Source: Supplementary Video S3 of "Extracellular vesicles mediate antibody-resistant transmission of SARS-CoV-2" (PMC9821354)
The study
The authors express the SARS-CoV-2 envelope protein (called 2-E, earlier reported to form a pH-sensitive cation channel) in cultured cells, or infect cells with the live virus, and examine the cells with light and electron microscopy and virus assays.

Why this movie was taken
It is one of two live recordings (S2 and S3) that follow individual Vero E6 cells (African green monkey kidney epithelium) after transfection with a 2-E-mCherry plasmid; no virus is present. Single panel: bright field (grey) overlaid with mCherry fluorescence (red), which reports the tagged 2-E protein. Transfection is transient, so not every cell need be red. Leica SP8 STED confocal, 100x oil objective; the methods say observation began about 10 h after transfection, but the exact time for this movie is not given. The printed clock runs from 9:09:08 to 11:11:14 (about 2 h, 242 frames, about 30 s apart). Scale bar at lower right 10 µm.

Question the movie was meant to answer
How do the shape and surface of a 2-E-mCherry-expressing cell, and the distribution of the red signal, change over time?

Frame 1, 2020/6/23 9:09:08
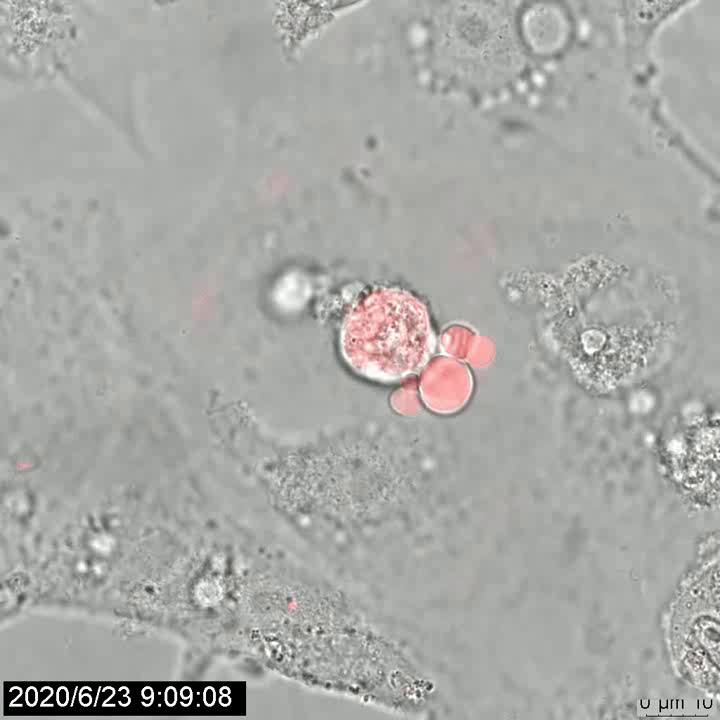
Vero E6 cells are epithelial cells that normally lie flat and adherent, with an actomyosin cortex holding the plasma membrane against internal pressure. In other work, the coronavirus envelope protein is a small single-pass membrane protein, found mostly in the ER, Golgi and intermediate compartment, where it assists virion assembly and can conduct cations. With no virus here, the movie follows what happens to a cell expressing 2-E-mCherry on its own.

The expressing cell is already in trouble: it has rounded up to roughly 14 µm and lost its spread shape, while most unlabelled neighbours stay flat, though some contain large vacuoles. Several smooth blebs, the largest about 8 µm, cluster on one side, where the membrane has probably come away from the cortex and been inflated by cytoplasm. The granular body carries mottled 2-E-mCherry signal, consistent with crowded organelles, whereas the organelle-poor blebs are filled almost evenly. That even filling is unexpected for a purely membrane-bound protein, and may mean small unresolved vesicles or freed mCherry. Signal offset from the outlines of the smaller blebs, striped in one, suggests they moved during scanning.

Rounding and blebbing fit apoptosis, but also other injury, including transfection stress; one frame cannot separate these or show that 2-E is the cause.

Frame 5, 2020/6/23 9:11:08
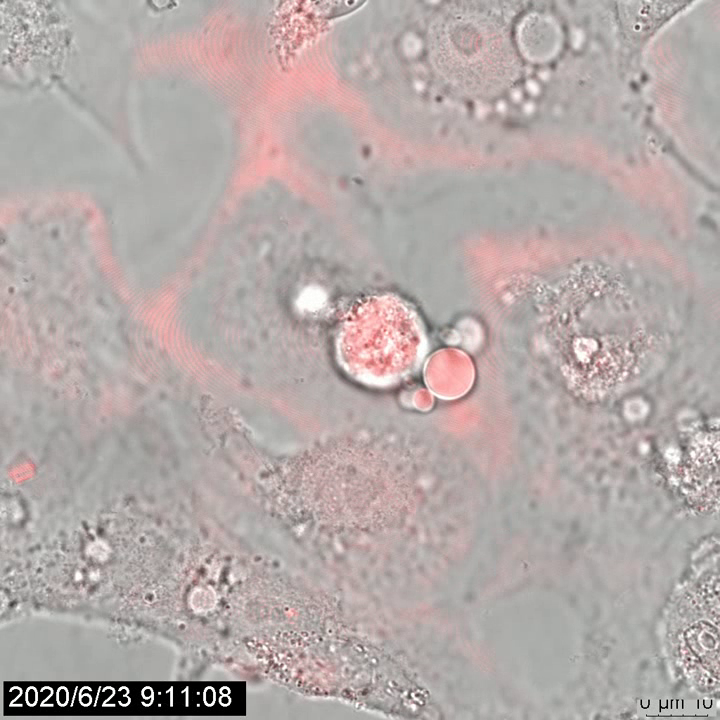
The expressing cell keeps its rounded, blebbing state, with its body and largest bleb almost unchanged in size. Both still carry 2-E-mCherry, so at least these compartments hold on to the tagged protein.

The smaller blebs change most. The outermost lost its signal within about a minute while its membrane outline remained, and the one beside it appears to shrink and fade. Rupture or leakage could empty a bleb this fast, and falling pressure or cortical contraction could shrink one. However, flat neighbours sharpen over the same interval, so a focal shift may simply have moved these blebs out of the optical section. The outline now seen around the outermost signal patch indicates it was a real bleb, not just scanning displacement.

Neighbouring cells probably have not begun expressing 2-E: the widespread new signal carries interference fringes typical of reflection near the coverslip, and mCherry synthesis and maturation generally take longer than two minutes.

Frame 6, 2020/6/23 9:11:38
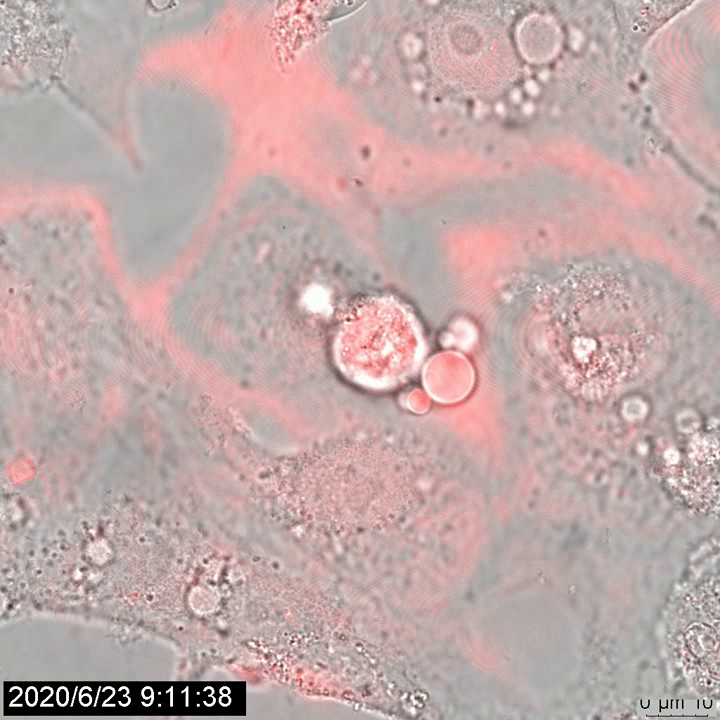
The expressing cell holds its rounded, blebbing state. Its body stays near 14 µm and the largest bleb near 8 µm, so neither shows the rapid swelling or retraction of an actively cycling bleb over these 30 s. The large bleb also keeps its even 2-E-mCherry signal, which suggests that its membrane is still intact and retaining its contents, with no sudden leak.

The small blebs remain clustered around it and shift only slightly. The pale bleb on the side facing the vacuole-rich neighbour now looks a little more strongly labelled, but reflection has brightened across the whole field, so the focal plane is probably still moving. That strengthens the focal-shift explanation for the earlier fading of small blebs and weakens rupture, without excluding it.

Within the body, the 2-E-mCherry pattern looks coarser, with refractile patches among the labelled material. Organelles may be rearranging or vacuoles forming, but a different optical section could look the same.

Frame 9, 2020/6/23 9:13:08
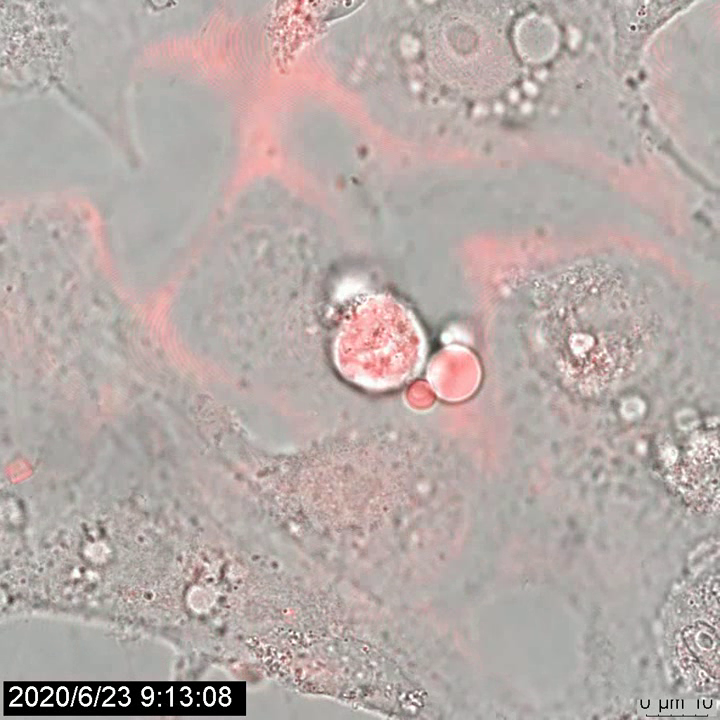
The expressing cell keeps its rounded body and large bleb, with 2-E-mCherry still filling the bleb, while its smaller surface structures keep shifting. The small labelled bleb below the large one widens from about 4 to 5 µm, mostly within the first 30 s, then holds. Real widening would roughly double its volume, through cytoplasmic inflow or fusion with the pale bleb beside it, which is no longer distinct. But a section nearer the bleb's equator would look similar, and focus is still changing.

On the opposite side, a refractile sphere without clear 2-E-mCherry moves steadily about 5 µm along the body's edge and blurs. It may be a tethered bleb or debris being drawn over the cell. The pale bleb facing the vacuole-rich neighbour loses its weak label again, so its earlier brightening was probably not 2-E accumulation.

The widespread signal recedes while flat neighbours keep their form, supporting reflection rather than new expression.

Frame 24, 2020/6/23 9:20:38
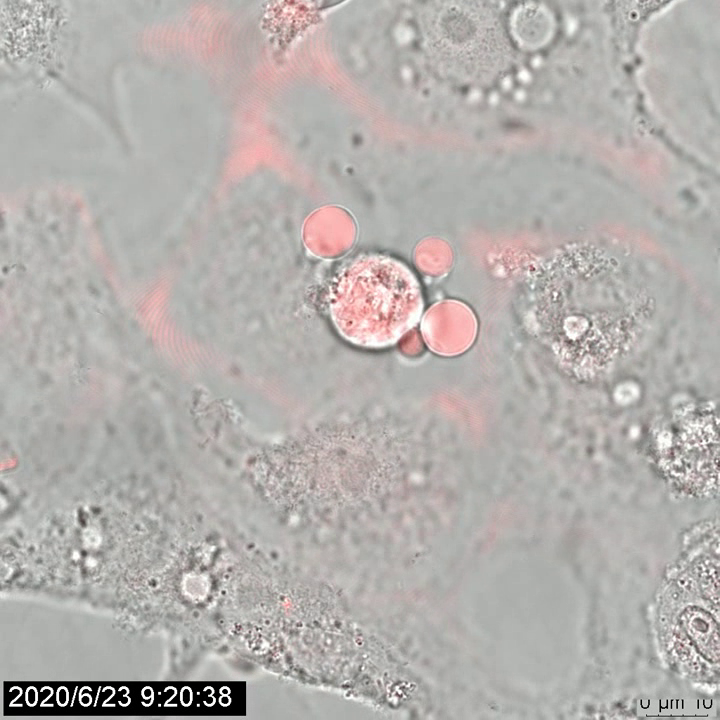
The expressing cell now displays at least four blebs carrying 2-E-mCherry, but the two newly labelled ones probably came into focus rather than newly inflated. The refractile sphere on the far side lifts off the body by 9:15:38 with a faintly labelled tip, and by 9:17:08 an evenly filled bleb about 8 µm wide sits there. The pale bleb beside the largest one similarly resolves into a labelled bleb of about 6 µm by 9:20:38. This corrects my earlier reading: the sphere was most likely a labelled bleb above the focal plane, not debris. Inflation of a second bleb from it remains possible.

The far-side bleb's signal is briefly doubled at 9:19:08, then single again, suggesting that it swung during scanning on a flexible neck rather than dividing. The body stays near 14 µm but shifts 4–5 µm relative to its neighbours, so its adhesion is probably weak. The original large bleb widens from about 8 to 9.5 µm by 9:15–9:18 and is back near 9 µm by 9:20:38. Cytoplasm may have flowed in and partly out, or the section may have passed through its equator. Its signal stays even, with no sign of leakage.

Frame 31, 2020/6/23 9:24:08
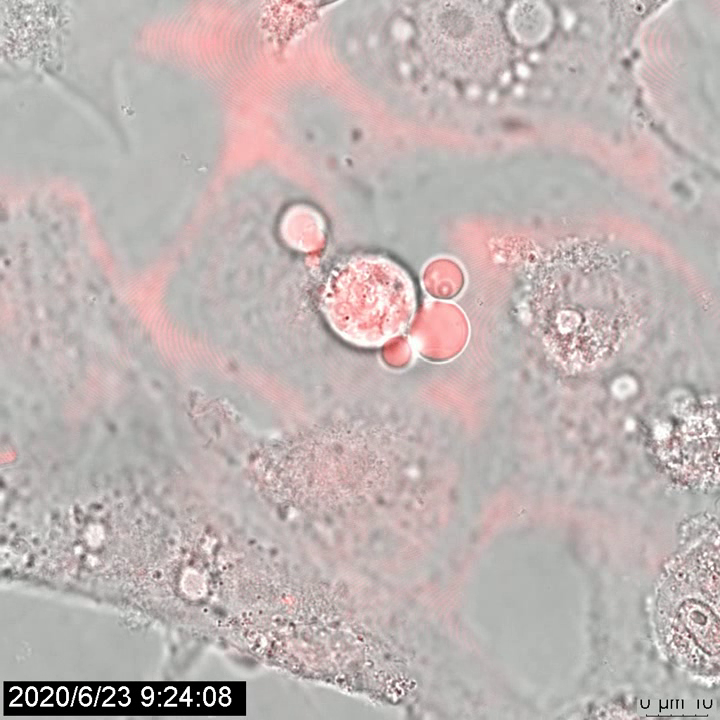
The expressing cell now shows how its far-side bleb is attached: a narrow labelled neck, visible from 9:22:08, joins it to the body. The bleb swings and moves outward, widening its gap from the body from roughly 1–2 to about 4 µm. This supports the flexible neck I inferred earlier. 2-E-mCherry in the neck suggests a membrane link, perhaps still open to cytoplasm, although signal alone cannot prove exchange. The neck may be stretching as the bleb floats or is pushed by fluid; pinching off into a separate fragment is possible, but no detachment is seen. The bleb looks slightly smaller by 9:24:08, but it is also defocusing, so shrinkage is uncertain.

The blebs on the opposite side draw together, with the upper one settling against the largest without merging. The largest stays evenly labelled, arguing against gross leakage. Ring-like marks come and go in the upper bleb, perhaps a moving vesicle or a scanning effect.

The brighter fringed signal among flat neighbours again fits reflection better than new 2-E expression.

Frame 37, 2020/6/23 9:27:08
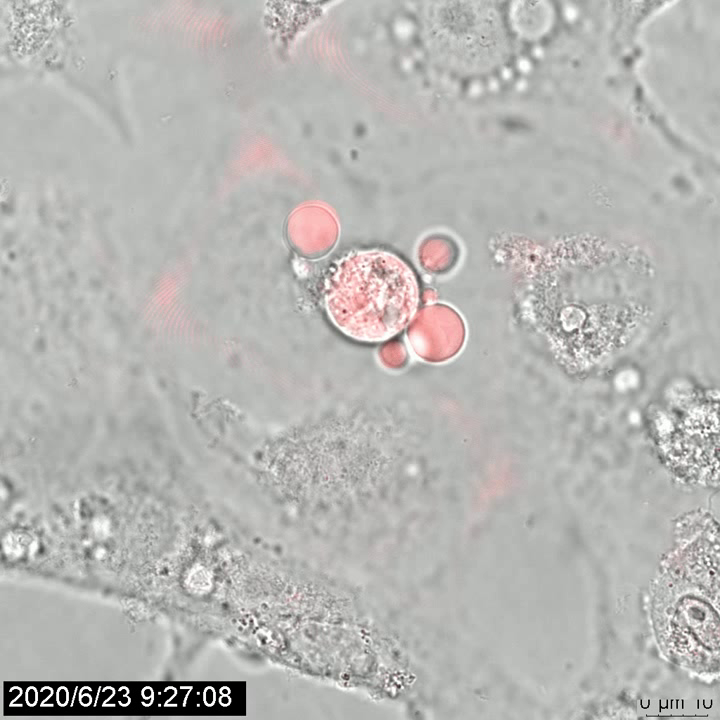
The expressing cell's blebs now behave as tethered spheres rather than pressure-driven bulges. The bleb that had settled against the largest one moves away from about 9:25:08, opening a gap of roughly 4 µm by 9:27:08. A small bead carrying 2-E-mCherry and a paler one are exposed between them. A thin membrane stalk under tension could break into beads like these, but they could also be small blebs previously hidden; no continuous connection is resolved.

The far-side bleb reverses its outward drift and swings closer to the body, as a flexible tether would allow. Its neck loses visible 2-E-mCherry and looks like a refractile knot, suggesting collapse or the start of sealing, although focus is rising as reflection fades. The bleb stays evenly filled and is about 8 µm across in focus, so its earlier apparent shrinkage was probably defocus.

The body stays near 14 µm, but patches poor in 2-E-mCherry are clearer, perhaps vacuoles or displaced organelles. Nothing yet shows gross membrane rupture.

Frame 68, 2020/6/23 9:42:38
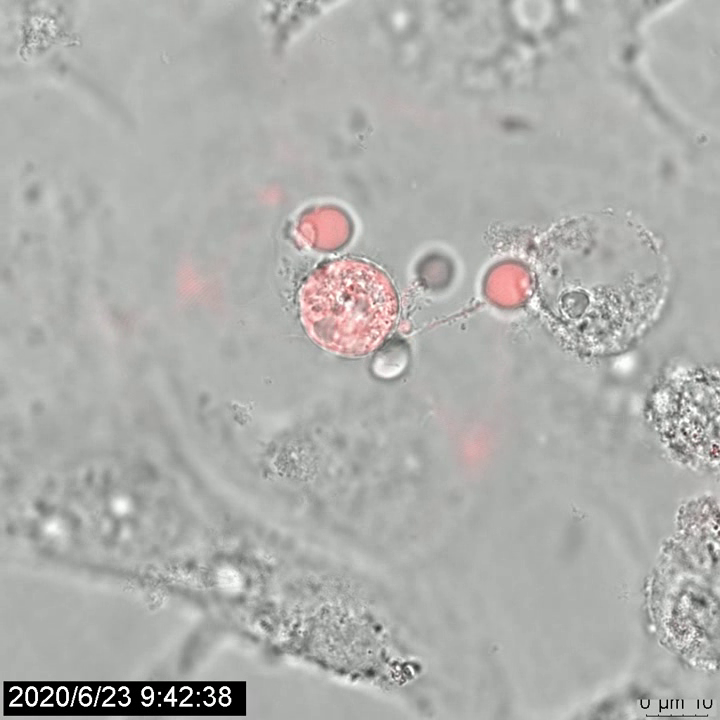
The expressing cell draws a thin membrane tether out behind its largest bleb. The bleb leaves the body surface by 9:32:08 and lingers 4–6 µm away, then moves fastest between 9:37:08 and 9:40:08, ending about 14 µm out against the vacuole-rich neighbour. The tether is beaded and carries some 2-E-mCherry, so this bleb is still linked to the cell, though beading may narrow or close the channel. Its labelled width falls from about 9 to 7–8 µm, so cytoplasm or membrane may be feeding the tether, unless the section has left its equator. Even signal and an intact outline argue against rupture. Fluid drift or adhesion to the neighbour could be pulling it.

The far-side neck shows label again, as beads, so its earlier loss was probably defocus. The bleb below the body loses most of its label by 9:32:08, and the upper one fades by 9:37:38. Both keep their outlines but look defocused, so leakage is unproven.

The neighbour, without clear 2-E-mCherry, shows a translucent, organelle-poor dome about 20 µm wide. It has probably not just inflated: its clear area and granular margin were already there at 9:09, and flat cells blur as the focus climbs, so the section is rising into it. Its cortex or volume control may have failed before the recording, through undetected 2-E, transfection stress or another injury.

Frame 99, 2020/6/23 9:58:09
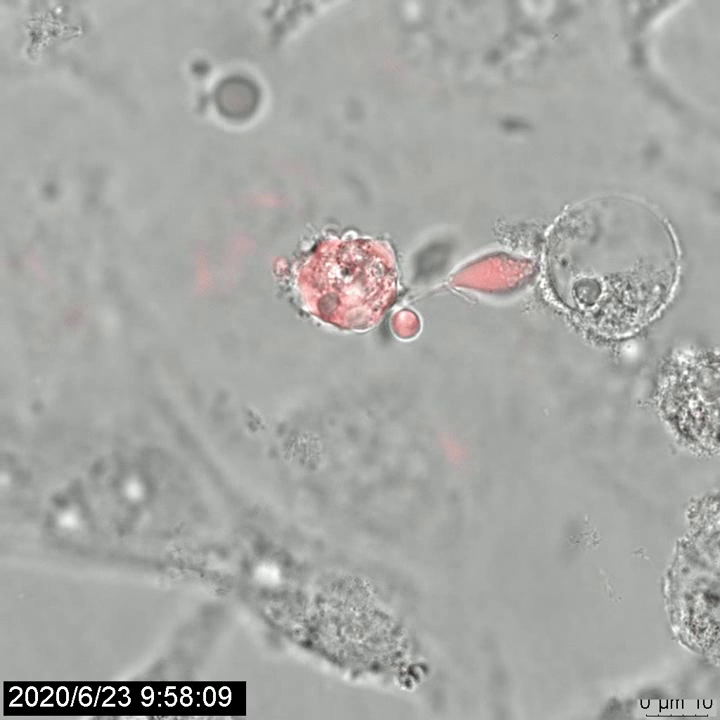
The expressing cell sheds one bleb while another is stretched between two anchors. The far-side bleb hangs on small beads until 9:51:39, then jumps about 10 µm away by 9:53:09 and drifts on, beads still attached. Its beaded neck has most likely pinched off or snapped, making a free vesicle like those dying cells release. Its 2-E-mCherry fades as it leaves focus, so leakage need not be invoked.

The largest bleb turns from sphere to spindle, mostly after 9:53:09, reaching about 14 by 6.5 µm while its tether shortens. Volume looks roughly conserved, so tension between tether and neighbour probably deforms it, with extra membrane coming from the tether or folds. Its signal turns granular. The bleb below the body regains label and rounds up, so its earlier fading was probably defocus.

The body grows a fringe of small blebs, suggesting new cortical failures, and its label-poor compartments become clearer, perhaps vacuoles. The unlabelled neighbour's dome shows a sharper, rounder rim about 22 µm wide. Flat cells blur further over the same interval, so the section is probably climbing toward the widest part of the dome, and continued swelling is not shown.

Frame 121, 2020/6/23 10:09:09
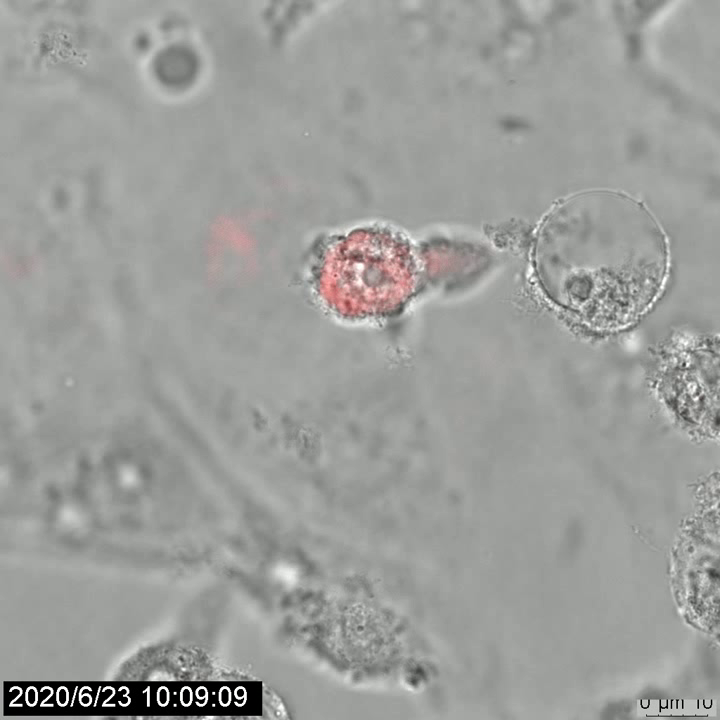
The expressing cell reels its largest bleb back in. The small round bleb below the body bends toward the tether at 9:59:09, and by 10:00:09 a tapered process filled with 2-E-mCherry stands where it met the thin tether base. That bleb has most likely merged into the tether, or been drawn along it. Either way, at least part of the tether is wide enough to hold labelled cytoplasm, so beading had not sealed all of it. A separate blurred shadow, already beside that bleb before, stays below the body.

By 10:01:39 the largest bleb separates slightly from the neighbour and rounds up, supporting my view that tension had made it a spindle. It then closes on the body, and by 10:05:39 it and the blurred upper bleb share one tapered outline, through fusion or overlap. Membrane tension or cortical contraction could retract it, though the body also shifts about 3 µm toward it. Its label nearly vanishes, then partly returns while still blurred, favouring defocus over leakage.

The body's bleb fringe becomes granular, and a rounded label-poor compartment persists. The unlabelled neighbour's dome stays about 22 µm wide with a sharp rim, so it neither ruptures nor visibly swells.

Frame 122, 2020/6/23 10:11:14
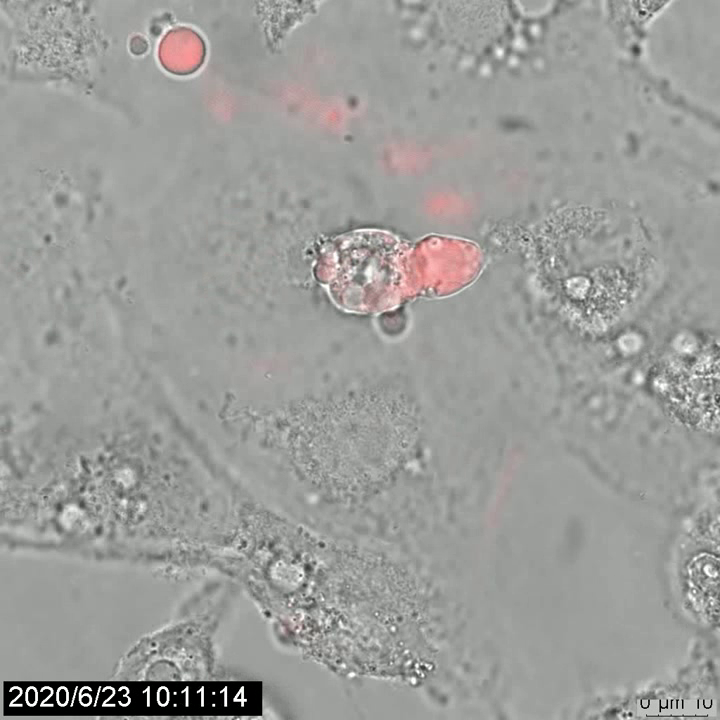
The detached bleb has stayed sealed. Back in focus, it is a smooth sphere about 7 µm wide, evenly filled with 2-E-mCherry at least 18 min after it left the cell. Its earlier fading was therefore defocus, and its membrane must have closed when the neck parted. It may have lost some volume since it measured above 8 µm while attached.

The largest bleb now joins the body through a broad, labelled base in place of a thin tether, so it has probably re-merged with the cell and its contents may be continuous with the body's. The upper bleb is no longer separate, and the joined lobe, about 10 µm across and 13 µm long, is broader than the largest bleb alone, so both have probably been taken in. Overlap is less likely but possible. A weakly labelled bleb of about 5 µm now appears below the body where the blurred shadow had been. It is probably that structure coming nearer to focus, so the bleb that vanished near the tether may still have merged.

The body shows several rounded, label-poor compartments, strengthening the case for vacuoles. Its lower 2-E-mCherry signal need not mean loss, because focus has moved down toward the flat cells. The same shift hides the rim of the unlabelled neighbour's dome, so its disappearance does not establish rupture.

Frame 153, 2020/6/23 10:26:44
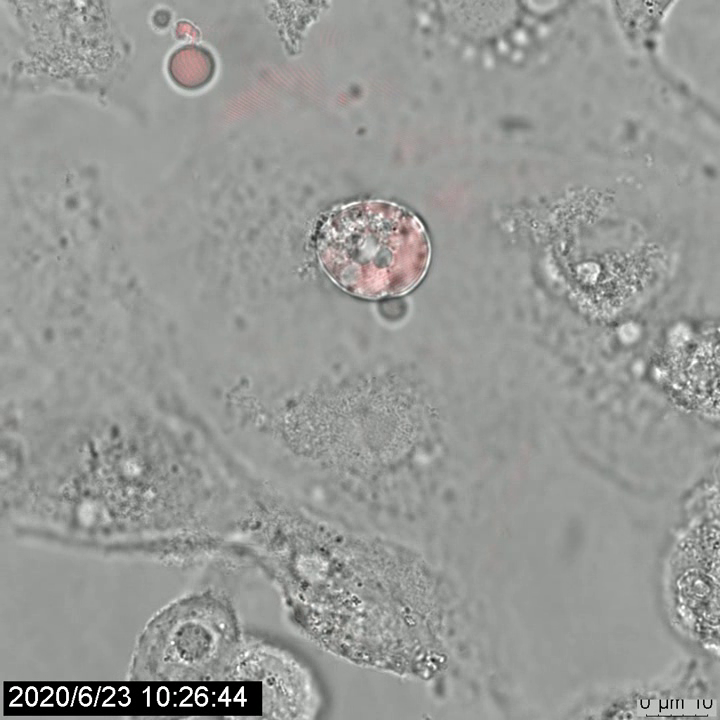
The expressing cell fully takes back its largest bleb, confirming that the two had re-fused. The waist shallows within 2–5 min and is largely gone by 10:18:44. The 27-µm-long pair becomes a smooth, nearly round cell about 18 by 16 µm by 10:26:44. Fast early shortening followed by slow rounding suggests membrane or cortical tension pulling the joined compartments toward minimal surface area. Excess membrane must be folded or internalised. The rounded cell holds roughly 2,400 µm³, about what the body at its widest earlier section (16 µm) and the bleb would hold together, so osmotic swelling is not needed.

The contents barely mix: organelles stay on the body side, while the bleb's cytoplasm persists as a 2-E-mCherry-rich crescent. Label also fills gaps around the vacuoles, so organelles probably exclude it rather than any barrier confining it. Vacuoles persist, including one beside the junction.

From about 10:25 the signal dims in cell and detached vesicle alike, so imaging probably contributes more than leakage.

At the bottom edge, an unlabelled cell with an already rounded top moves about 7 µm along its stalk toward the cell bridge above, carrying a round body about 5.5 µm wide with it, while the bridge hardly moves. It is probably being drawn up by tension in the stalk; more of it simply comes into view, so swelling is not shown.

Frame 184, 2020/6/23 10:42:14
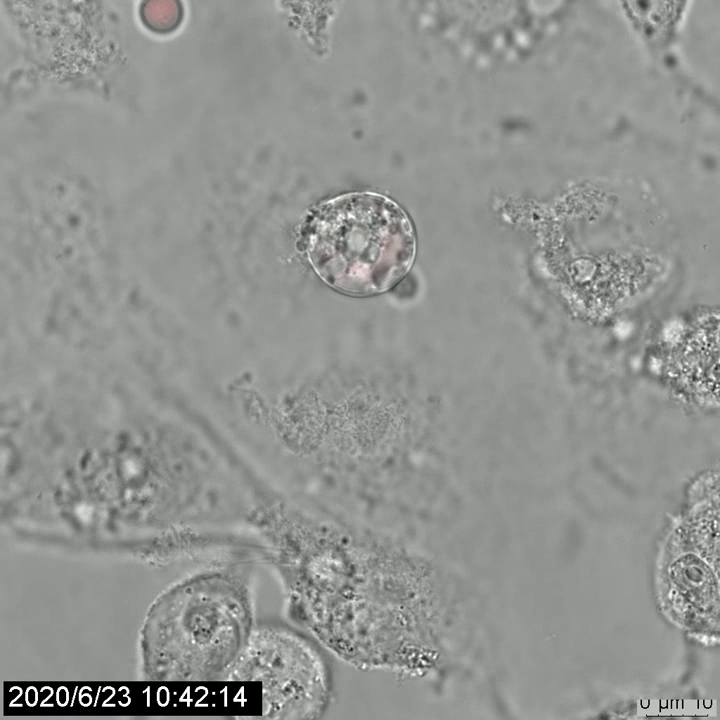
The expressing cell has nearly finished rounding, at about 17.5 by 17 µm, and now rearranges inside rather than blebbing. The 2-E-mCherry-rich crescent left by the re-absorbed bleb narrows by 10:29:14, then changes slowly. Small label-poor bodies and granules line the rim where label had been, so organelles or vacuoles are probably moving into this cytoplasm, or a different section is exposing them. This qualifies my earlier "barely mix".

The detached vesicle dims by 10:31:44 and then recovers about half of its signal, while the cell's signal stays at roughly a fifth of its level before the dimming. Imaging therefore explains the vesicle's dip but perhaps not the cell's whole loss; dilution, mCherry quenching or slow leakage are possible, though cell and vesicle may lie at different heights. The smooth outline shows no rupture. The vesicle stays round and drifts about 9 µm farther away.

The small bleb, whose weak label is no longer detectable, shifts around the surface while the crescent hardly turns, so it probably swings or slides rather than reporting cell rotation. Two unlabelled cells at the bottom edge look rounder and more sharply bounded as they move farther into view, so rounding without visible 2-E is likely, though part of it is their entry into the field.

